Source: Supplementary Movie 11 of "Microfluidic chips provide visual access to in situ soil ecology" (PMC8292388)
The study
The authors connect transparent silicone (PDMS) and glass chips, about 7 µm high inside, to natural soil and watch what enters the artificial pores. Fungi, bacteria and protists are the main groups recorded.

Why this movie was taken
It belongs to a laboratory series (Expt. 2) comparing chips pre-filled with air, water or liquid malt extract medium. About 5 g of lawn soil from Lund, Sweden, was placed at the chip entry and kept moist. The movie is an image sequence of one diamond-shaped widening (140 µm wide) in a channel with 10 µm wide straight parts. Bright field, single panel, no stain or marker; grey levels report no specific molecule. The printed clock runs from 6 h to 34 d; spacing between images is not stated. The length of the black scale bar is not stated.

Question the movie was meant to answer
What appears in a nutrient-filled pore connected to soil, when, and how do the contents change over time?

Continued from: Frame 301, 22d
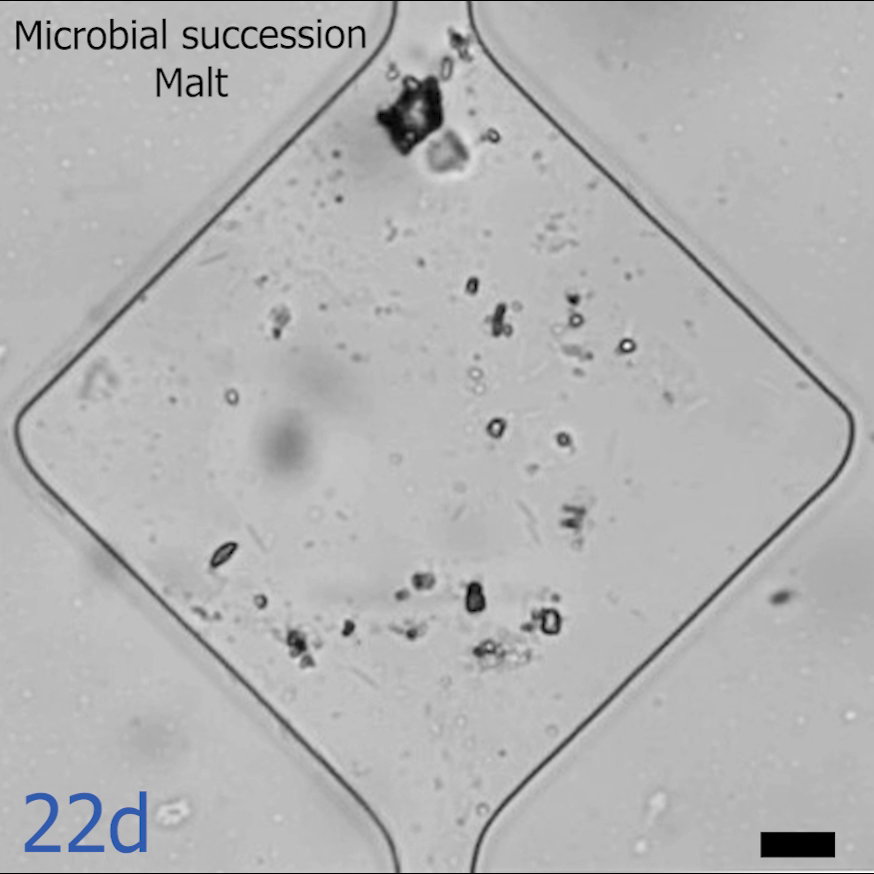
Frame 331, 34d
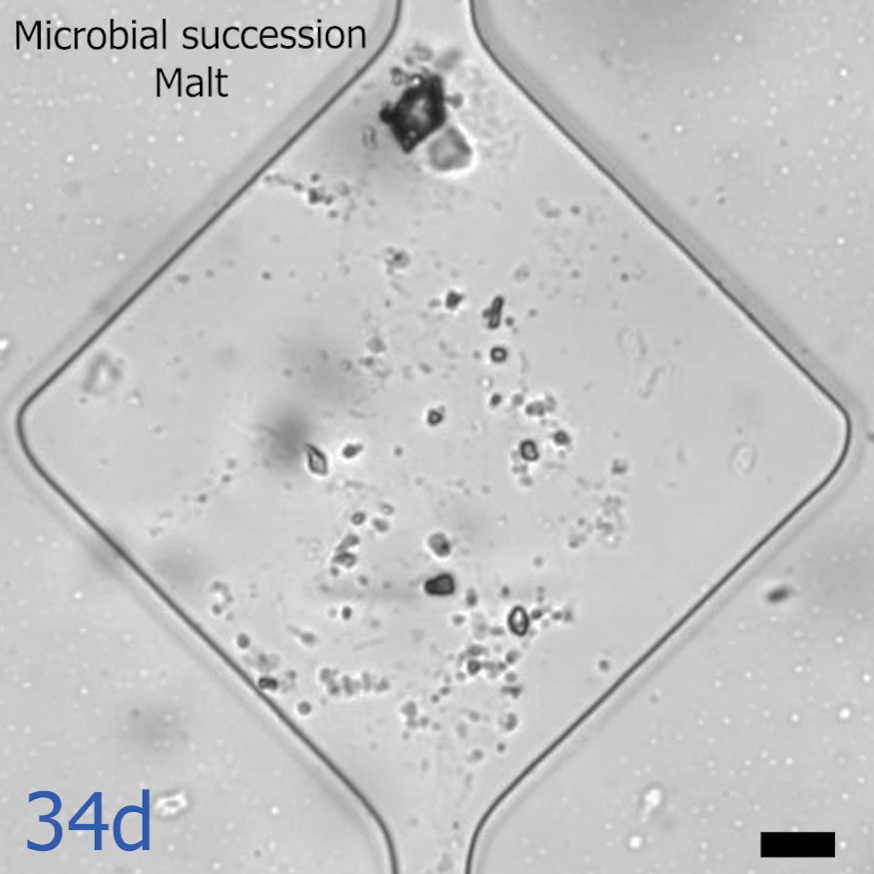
By 34 d, rounded bodies have largely replaced rods as the commonest small contents of this pore. Many, about 2 µm across, lie in clusters, short rows and arcs through the lower half and around grains right of centre, while only a few faint rods remain. Clustering suggests cells dividing and staying together, perhaps coccoid bacteria or yeasts living on residues and lysed cells. Starved bacteria elsewhere can also become short and rounded, but spores, cysts or gathered debris are possible too.

Protists may still visit: pale oval outlines, about 5 µm long, lie toward the right corner, and a small tapered body with a tail-like thread near the lower-left wall could be a flagellate. Most grains in the lower half, which had held still for weeks, have now moved, several by about 5 µm or more, and the large dark one has turned on its side. Both angular bodies near the upper neck and a few other grains stayed within about a micrometre, and the darker body has not grown further. Passing organisms or local flow therefore fit better than a strong flush, and either could also have gathered some of the round bodies.

Twelve unseen days hide the order, but no new hypha is evident, so the fungus's visible occupation here was early and brief.

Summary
A soil community meets a sugar-rich pore, and different members use it in turn. At 6-21 h colonisation lagged: soil grains and a few possible rods were present, without established growth. A probable fungus crossed between 21 and 24 h, its hypha likely financed by mycelium elsewhere. By 28 h bacterial rods had become more numerous at two nearby sites, suggesting division on malt nutrients; by 2 d they had spread out and roughly doubled. A new branch, about 90 µm long at 2 d, suggested that the fungus was feeding here, and more branches followed. By 5 d its hyphae looked like empty tubes. Their walls were barely traceable at 12 d, at most a short stretch at 15 d, and not found at 22 d, through decay, displacement or focus.

Probable protists appeared from 8 d. Rods were common at 9 d and sparse from 12 d through 22 d; grazing could explain the decline, but feeding was never seen. A dark angular body appeared near the upper neck by 8 d and enlarged between 12 and 15 d, probably as a crystal. By 34 d rounded bodies predominated, perhaps bacteria, yeasts or spores using residues.

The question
The movie answers partly. A hypha is clear at 24 h and 28 h, bacterial rods at 28 h and 9 d, and hyphal emptying is likely at 5 d. Probable protists (8 d, 12 d, possibly 15 d and 34 d) and late round cells (34 d) are less certain. The visible order was therefore early fungus and bacteria, then probable grazers and a changing bacterial community, without a visible fungal return. The companion water-filled pore, imaged at the same clock times, shows no hypha at any of them and no comparable abundance of rods at 9 d. That fits malt favouring the early fungus and the bacteria. The companion air-filled pore, however, holds many hyphae from its first image at 8 d and still some at 41 d, so hyphae do not need malt to enter. With one pore per treatment, these contrasts could be chance. Uneven gaps and shifting focus hide arrivals and make counts approximate, nothing identifies species, and nutrients were not measured.

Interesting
1. The hypha looked empty by 5 d and was all but gone by 15-22 d, whereas hyphae in the air-filled pore kept visible walls for weeks. The fungus may have exported its cytoplasm before autolysis or bacterial chitinases removed the walls; different species could also explain the contrast. I am fairly confident of emptying, less so of wall loss. A viability dye, a chitin stain and focal stacks would test both.

2. The dark angular body near the upper neck was absent at 5 d, about 10 µm long at 8 d, and roughly 30% larger in area with sharper facets at 15 d than at 12 d, while most neighbouring grains kept their size. It then stayed much the same to 34 d. Growth in place is likely, microbial cause is a guess: nutrient turnover could have supplied phosphate and ammonium for struvite, which bacteria precipitate elsewhere (PMC4025044), or oxalate. Raman spectroscopy, frequent imaging and sterilised-soil controls would test this.

3. Round bodies replaced rods as the commonest small contents by 34 d. This could mean new colonists, starved rods that rounded up, or spores; confidence is low. DNA staining, FISH and continuous tracking would distinguish them.

